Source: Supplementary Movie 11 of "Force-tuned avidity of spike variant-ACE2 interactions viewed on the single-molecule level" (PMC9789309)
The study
The authors use high-speed atomic force microscopy (AFM), force spectroscopy on living cells and molecular dynamics simulations to examine how Spike trimers of different variants move and bind ACE2. Each trimer has three receptor-binding domains (RBDs), the parts that contact ACE2.

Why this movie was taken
It is part of the tests of a Spike mutant, N234Q, which lacks one glycan site. Purified soluble mutant trimer, made in HEK cells, was deposited on mica and imaged in buffer; the matching figure panel has free soluble human ACE2 (10 µg/ml) in the buffer. That this movie also contains ACE2 is inferred from that panel. There are no cells and no fluorescent markers: this is a single-panel AFM view in which colour normally shows height (brighter is taller). The field is about 100 × 100 nm; scale bar 20 nm. The printed clock runs from 0 to 469.392 s; distinct images appear to be about 1.2 s apart on average (calculated, not stated), and many file frames are repeats.

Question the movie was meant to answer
What shape and movements does the mutant Spike trimer show over time, and how does it behave with respect to ACE2 in the surrounding solution?

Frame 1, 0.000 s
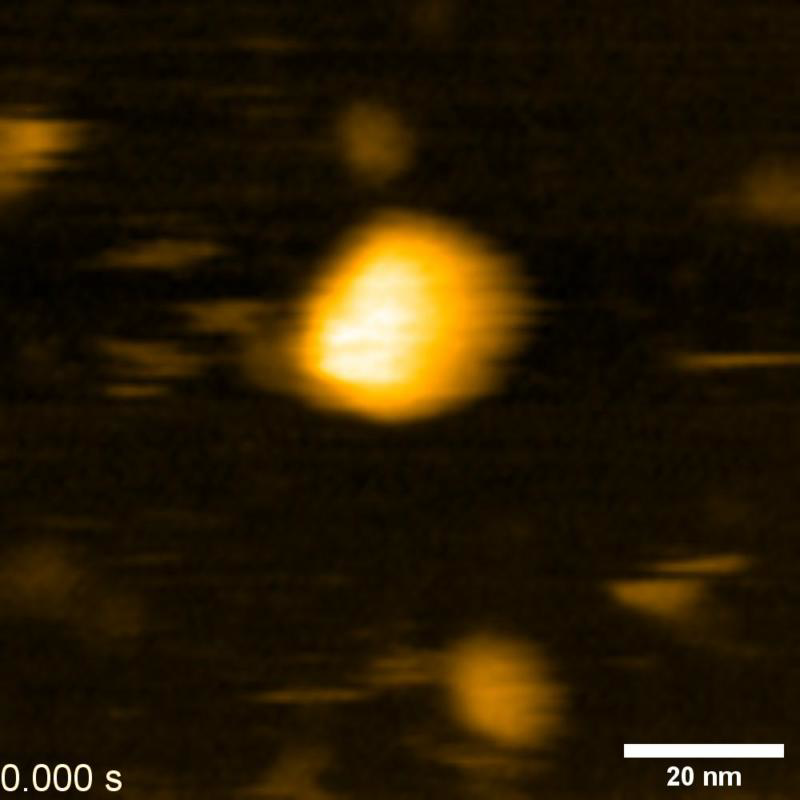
The central particle is most likely a single N234Q Spike trimer adsorbed on mica, free to flex and turn in buffer. Each of its three subunits carries an RBD on a hinge: lowered, the RBD packs against its neighbours and hides much of its ACE2-binding surface; raised, it can grip the receptor. Other structural and simulation work indicates that the glycan at N234 slides into the space beneath a raised RBD and helps prop it up. Without it, RBDs should favour the down state and bind ACE2 less readily. The movie can test whether the trimer opens, and whether ACE2, presumably in solution, stays attached when they meet.

At the start the trimer is compact, a rounded wedge about 25–28 nm across, somewhat enlarged by the width of the AFM tip. Its tallest mass lies to one side and slopes down to a lower flank, so the trimer is probably tilted or lying unevenly; no three separate RBDs can be resolved. Lower particles of roughly 9–14 nm lie apart from it, a size compatible with ACE2, though Spike fragments could look similar. Some appear only as streaks, as expected if they move during the scan. A faint low shoulder touches the trimer, but one frame cannot show binding.

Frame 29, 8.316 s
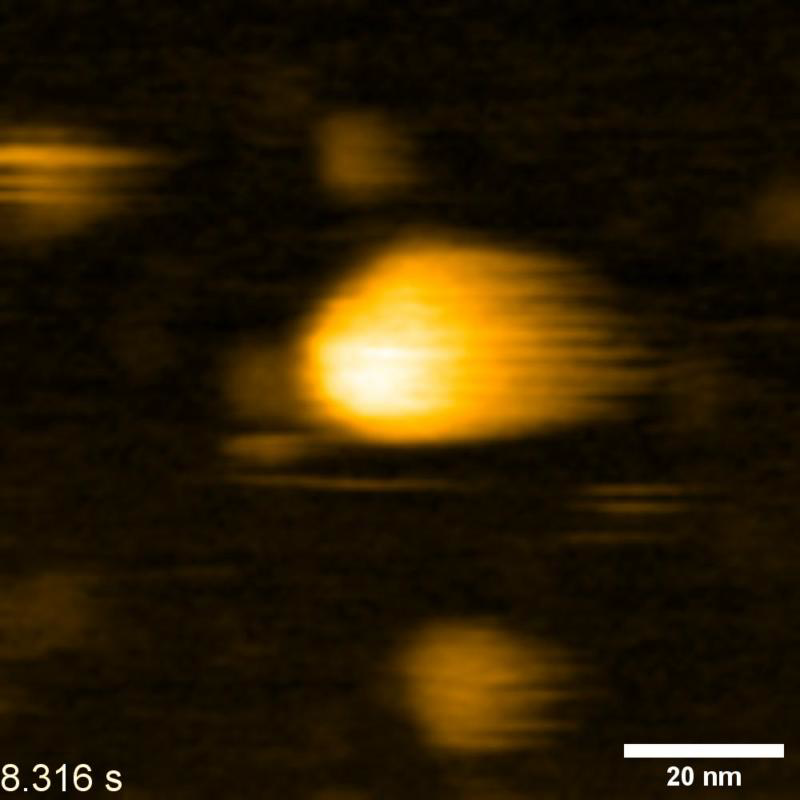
The N234Q trimer holds one compact form over these eight seconds: the tall mass stays on the same flank and no RBD separates from the body. Its summit does vary between scans, with a broken, streaky top at about 1.8 s that is a whole wedge again by 2.8 s. A part of the trimer probably flexed or rocked under the tip faster than one scan could follow, then settled. The long tail at 8.3 s is not an opening RBD, because the separate particle below trails the same way just after a scan-wide disturbance at 7.4 s, pointing to poor tip tracking.

The low shoulder stays beside the trimer throughout, so it is more than a passing contact. It could be ACE2 held by the trimer, but the small particles nearby also keep their places without touching it, so adsorption to mica explains it equally well. Another small particle is seen only at 4.6 s, showing that some molecules are loosely held and exchange or move within about a second.

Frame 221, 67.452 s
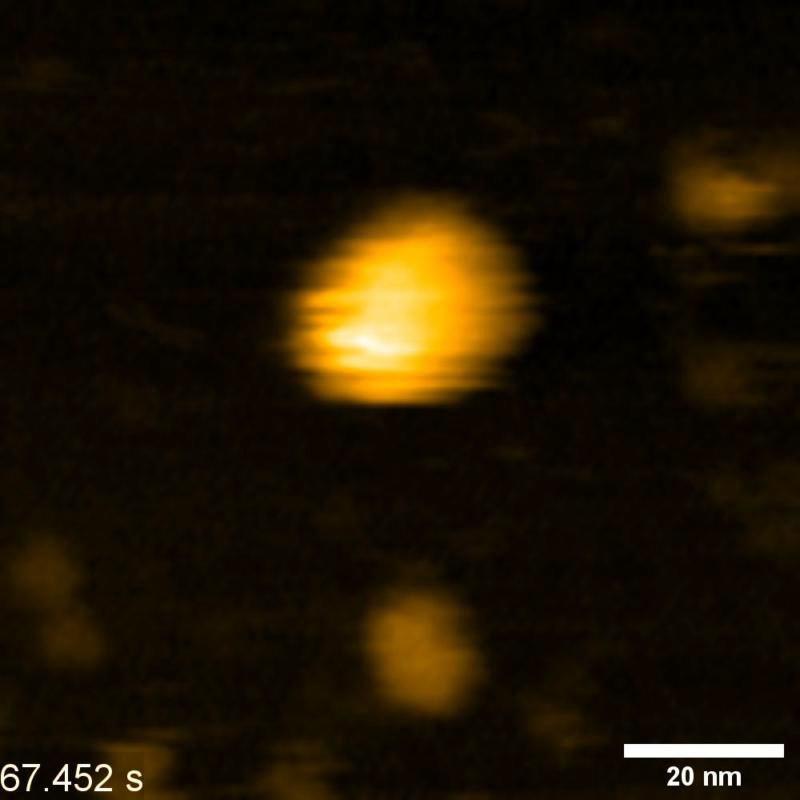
The N234Q trimer remains one closed-looking body through this minute, while smaller molecules settle against it and leave. The low shoulder stays on the same flank until about 40 s, creeping a little along the edge and standing out as a distinct small particle at 36–38 s, and is gone by 41 s. A contact of roughly 40 s is long for a chance touch, so weak attraction to Spike is possible, but a molecule adsorbed on the mica next to the trimer would look the same. Its departure shows that it was not a permanent complex.

Another particle meets the trimer near that flank at 44 s, sits just off it at 45–48 s, then touches again and appears to work its way around the edge to the opposite end by 55–58 s before it is gone at 59 s. If these are ACE2, they skirt the base of the trimer and do not sit on top of it, which fits mostly lowered RBDs but does not show RBD binding.

The trimer's summit broadens into a ridge at 48–58 s, then looks narrower and broken at 67 s, with a ragged flank and an abruptly cut edge. The separate particle below stays smooth in that scan, so the trimer itself probably rocked or flexed, possibly pushed by the tip. No RBD visibly lifts away.

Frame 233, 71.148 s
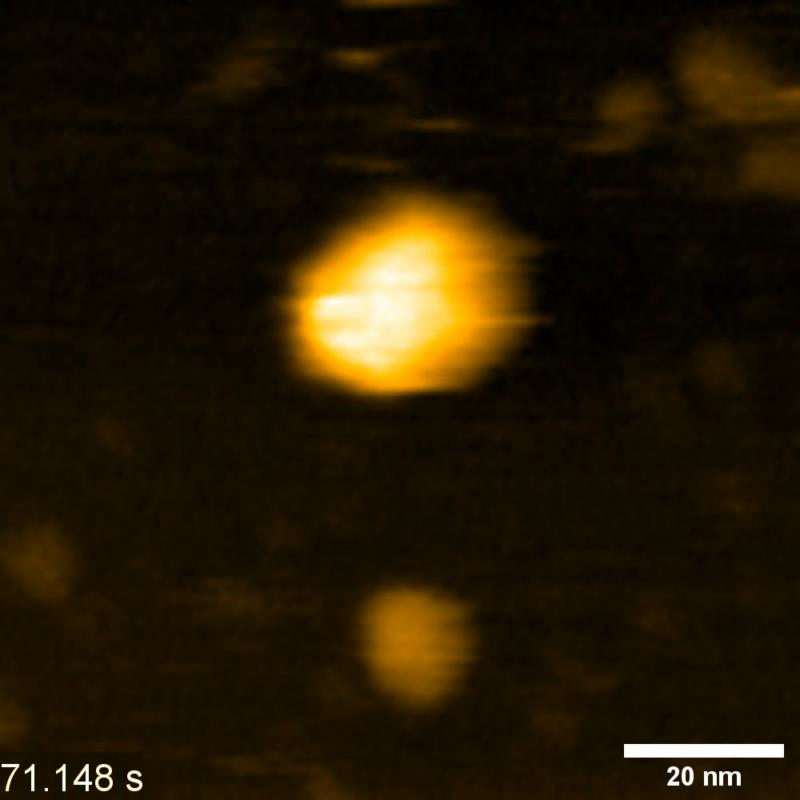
One flank of the N234Q trimer is mobile, while the rest of the body keeps its place. The narrow, broken summit of 67 s becomes a tall ridge again within a second, so that change was reversible and not damage. At 68–69 s the ridge ends in a short beak a few nanometres long. The same flank is ragged and notched at 70 s, then smooth and filled out at 71 s, with a broader summit. The separate particle below shows no matching change, so this is probably a domain, perhaps an RBD or its neighbouring N-terminal domain, shifting faster than a scan can follow; rocking under the tip remains possible. The beak is as tall as the ridge it continues, unlike the low ACE2-sized particles, which argues against a newly bound receptor.

A small particle lies just beyond the opposite end at 69 s, and one lies nearby at 70 s, but neither visibly attaches and that spot is empty at 71 s. If these are ACE2, proximity alone did not produce a lasting complex.

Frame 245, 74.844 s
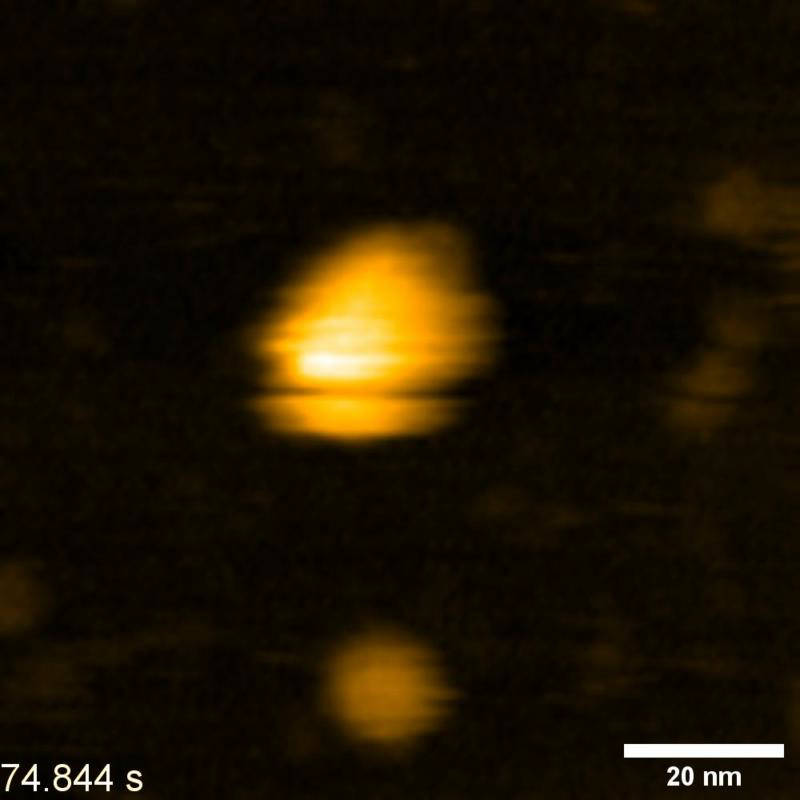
The N234Q trimer stays compact from 71 to 73 s, its tallest mass on the same flank, then reshapes within about two scans. That broad summit draws out into a narrower ridge at 73.9 s, and by 74.8 s only a short band on the usual flank stands out. The rest of the body looks lower, but each scan is shaded relative to its own tallest point, so one raised spot darkens everything else; measured against the separate particle, the body is no lower than at 73 s. A small part of the flank probably jumped up or was caught by the tip. The trimer has not split: the dark gap follows a single scan line that also crosses a small particle far to the side. Its sideways shift is shared by the separate particle, so it is drift.

A low lobe appears at the trimer's narrow end at 74.8 s. It could be ACE2 arriving or a lowered part of Spike, and one scan cannot decide. The outlying small particles rearrange or vanish beyond the shared drift, so these molecules remain loosely held. No RBD visibly separates from the trimer.

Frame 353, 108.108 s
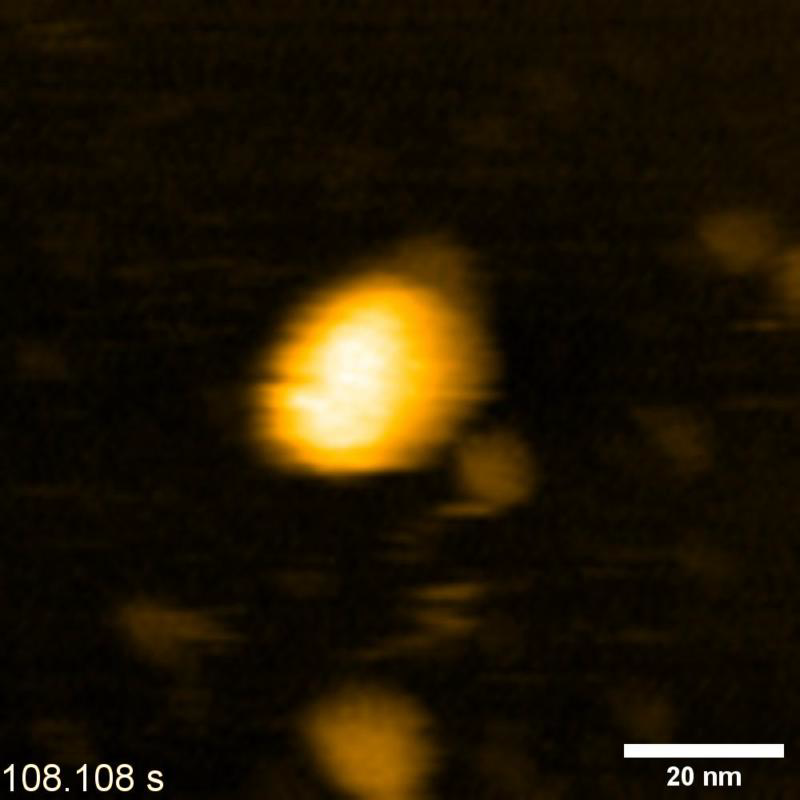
The N234Q trimer stays seated and compact while one spot on its usual tall flank starts to jump up more often. A broad summit returns by 76 s and lasts to 96 s with few breaks. From 98 to 106 s the bright top shrinks to a narrow band in 7 scans, one or two at a time, and by 108 s the full ridge is back. In the strongest cases, at 101 and 103.5 s, the bare mica dims along with the body. Shading is set by each scan's tallest point, so mainly a small patch has become taller while the body keeps its height. A domain on that flank, perhaps an RBD or an N-terminal domain, may be flicking upward for a second or so; the patch's abrupt, line-by-line edges leave tip contact possible. A side bulge at 80 s is gone by 86 s, and no RBD clearly lifts away.

The low lobe at the narrow end fades at 83–85 s. At 88–89 s a distinct small particle projects there, and the lobe then stays in almost the same place to 108 s. That makes a small neighbouring molecule, possibly ACE2, somewhat more likely than a lowered part of Spike. At 108 s another ACE2-sized particle, about 10 nm across, abuts the trimer's flank. Streaks beside it suggest mobile molecules, and binding is unproven.

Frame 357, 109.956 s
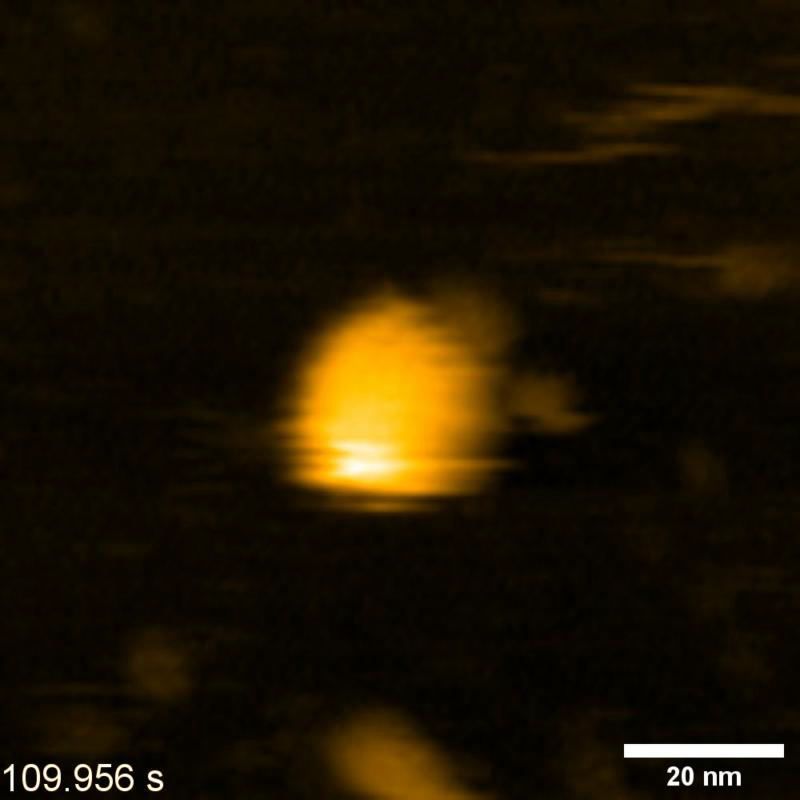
The N234Q trimer shows another brief upward jump of a patch on its usual flank. The tall ridge of 108–109 s gives way at 110–111 s to a short, streaky band at that end, above a body that looks broad and low. The separate particle and the mica dim with it, though, by roughly 10%, so the body has kept its height and the patch has become relatively taller. Such a change within one scan fits a domain flicking up, perhaps an RBD, or the tip briefly catching a loose part of the flank; the streaks favour the tip having some part in it. No RBD visibly lifts away.

The low lobe at the narrow end is there both before and after the change, so it does not depend on tilt. At 110 s it looks wider and set slightly apart from the body, which suits a small adsorbed molecule, possibly ACE2, though a lowered part of Spike remains possible.

The particle abutting the flank at 108 s is almost gone a second later, so that contact was brief. At 110 s a similar one lies farther along the same flank, whether the same molecule or another cannot be told.

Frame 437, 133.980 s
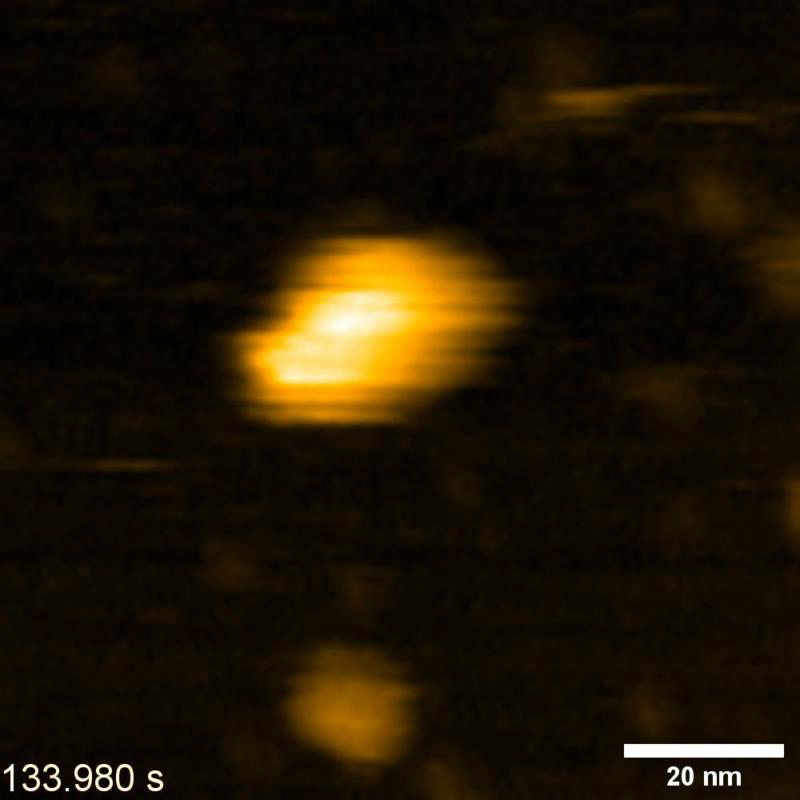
The N234Q trimer keeps its seat while its usual flank flickers almost constantly. The tallest part shrinks to a small patch in 9 of the 25 scans between 112 and 135 s, among them 117, 120, 122 and 126–128 s, and fills out again in between. At 120 and 122 s the separate particle and mica dim together with the body, so a small spot is standing higher and the trimer has not sunk. A loose domain flicking up, or being caught by the tip, would explain this. At 134 s the trimer stretches to about 36 by 24 nm with an oblique ridge. The separate particle stays round in that scan, so the trimer itself probably tilted or turned, though its straight-cut edges suggest tip pushing. No RBD visibly lifts away.

The narrow-end lobe is last distinct at about 114 s; afterwards only a thin low rim remains along that side.

No small molecule settles clearly on the trimer. The flank particle is gone by 114 s, and a thin arm at 126 s, probably a swept molecule or flexible part, is gone by the next scan. A faint small particle lies against the separate particle from about 114 to 120 s, and at 122 s the two look like one longer body. Contacts therefore also form away from Spike, and need not involve RBDs.

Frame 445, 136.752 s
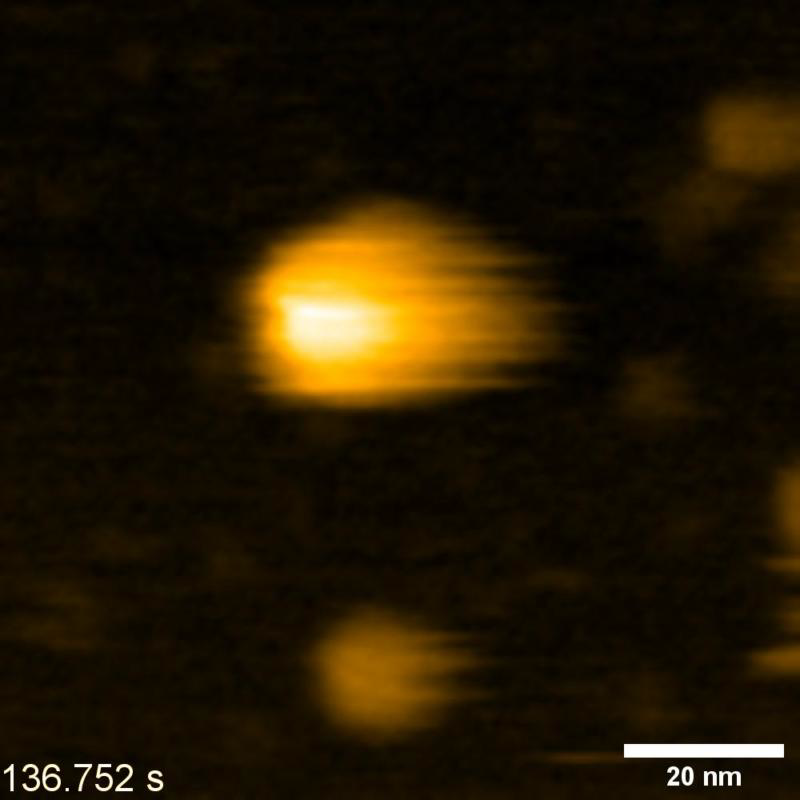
The N234Q trimer springs back from its stretched, oblique form within about a second, so that pose was a passing tilt or distortion and not a lasting rearrangement. By 134.9 s it is a rounded wedge again with a broad summit on the usual flank. At 136.8 s the body keeps that outline while the summit has narrowed to a patch about 13 nm long, another small shift of the kind seen before. No RBD separates from the body. The long tail, greatest at 135.8 s, is poor tip tracking: the whole scan is disturbed then, and the separate particle also trails before and after. It would hide any small lobe at the narrow end, so whether one is still there cannot be judged.

An ACE2-sized particle, roughly 10–12 nm across, appears well away from the trimer at 135.8 s and is still there at 136.8 s. It probably landed on or slid across the mica; it makes no contact with Spike.

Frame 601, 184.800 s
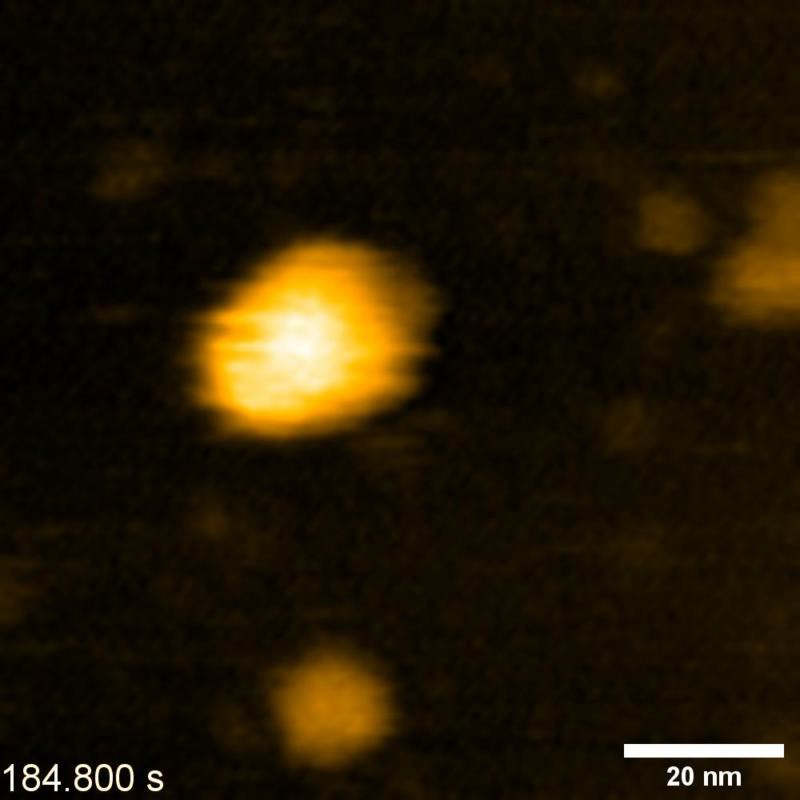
The N234Q trimer goes through about ten seconds of strong disturbance and then settles into a rounder, fuller pose. From 139 to 150 s its summit is repeatedly broken into bright bands that run out along the scan lines. At 145–146 s the body really is narrower and lower, because the separate particle beside it keeps its full height and round shape; the trimer was rocking, flexing or being pushed. From 150.6 s it is a rounded oval, roughly 25–30 nm across, with most of its top raised. The body has probably reseated on the mica with more of its top facing the tip.

The usual tall flank stays restless at first: narrow tall streaks return there at 152–154, 161–164 and 171–172 s, for up to four scans in a row, and merge into a broad central summit by 185 s. At 153 s the separate particle and mica dim with the body, so the streak is a spot rising and the trimer has not sunk. Fast jitter of a domain, perhaps an RBD, would explain this, and tip contact could help, but none visibly lifts away.

A thin low shoulder lies along the opposite flank. It is probably a lower part of Spike; a bound ACE2 cannot be excluded, though no distinct ACE2-sized particle is seen docking.

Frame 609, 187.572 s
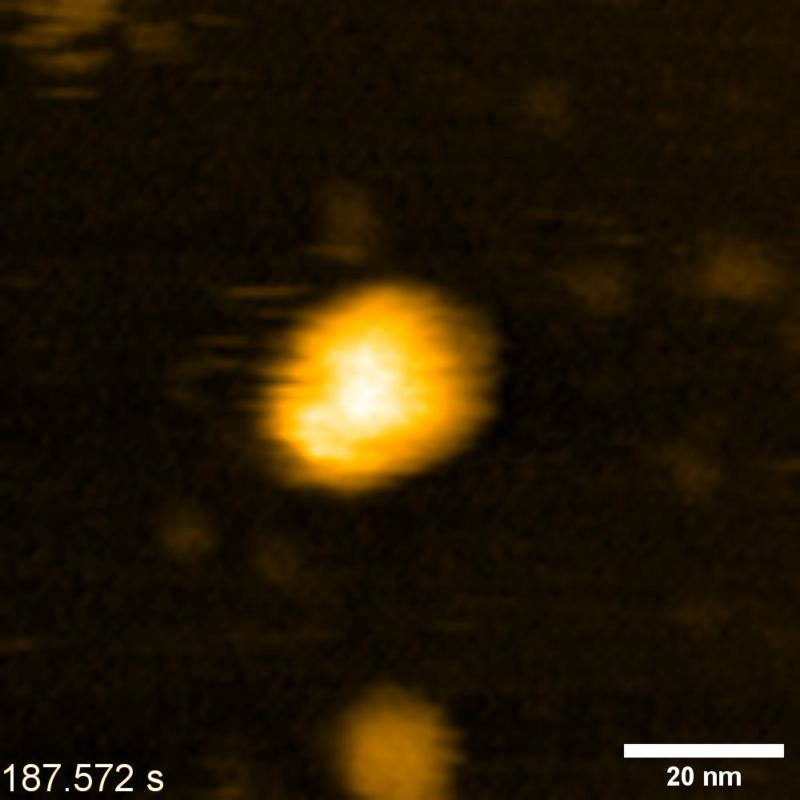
The top of the N234Q trimer keeps rearranging from scan to scan while its base holds the fuller, rounded pose reached by 152 s. The broad central summit shifts toward the usual restless flank at 185.7 s, splits into two short ridges with a dip between them at 186.6 s, and is central again at 187.6 s, with a small secondary peak left on that flank. The outline barely changes, which favours local movement of an upper domain, perhaps an RBD, over whole-body tilting. Because the ridges run partly along scan lines, tip contact may contribute; they do not prove two resolved RBDs. The low shoulder on the opposite flank persists.

Small molecules stay mobile. An ACE2-sized particle seen at 185.7–186.6 s is gone from its place at 187.6 s, with streaks farther off where it may have been moving. A fainter one ends up a few nanometres from the trimer, and streaks appear beside the restless flank, suggesting molecules skimming past. None visibly docks.

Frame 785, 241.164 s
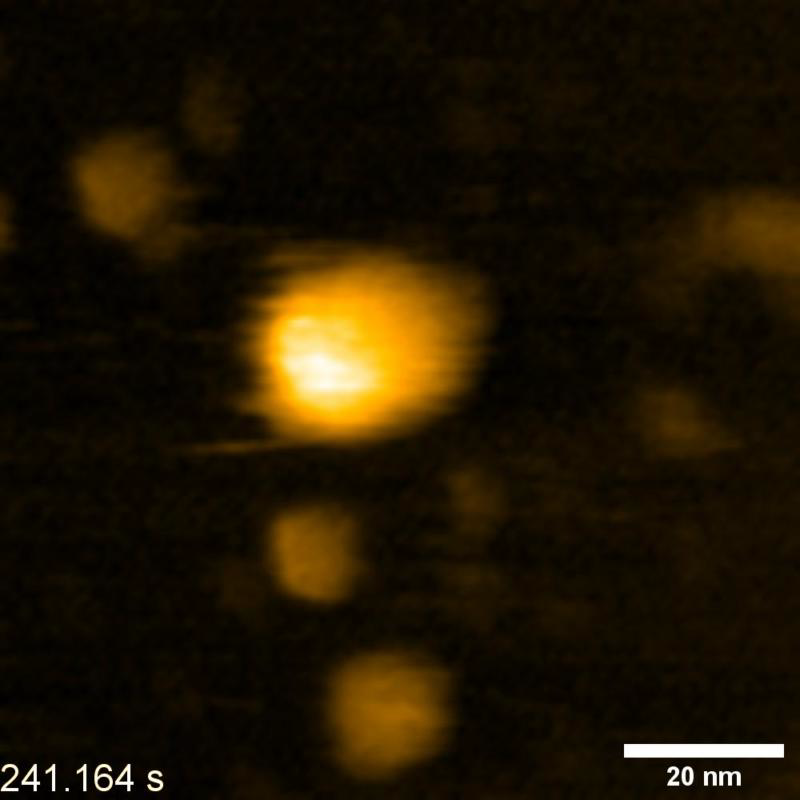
The N234Q trimer keeps its fuller pose through about 224 s, then shifts its weight back to the restless flank. Until then a central summit persists with a smaller peak on that flank, so the two-level top is a recurring feature, perhaps two parts of the trimer head. By 233 s the centre is lower and the flank tallest. At 241 s the body slopes from that flank to a broad low side. The nearby separate particle stays rounded, so the trimer probably tilted back toward its early wedge form, though flexing or tip pushing could contribute. The reseating was long-lived but reversible, and no RBD visibly lifts away.

More ACE2-sized particles now lie on the mica, and several touch the trimer for seconds. One reaches the restless side at 190 s and is gone by 194 s. A low bump sits on the restless flank from about 200 to 211 s, a stay of some 11 s. A taller particle abuts the opposite side in one scan at 226 s and is gone by the next. Another low bump lies on the restless flank at 236–239 s, and at 241 s a particle sits about 8 nm from the trimer without contact. If these are ACE2, they meet Spike often but do not stay, at least at this low level near its base; adsorption to mica could hold them equally well.

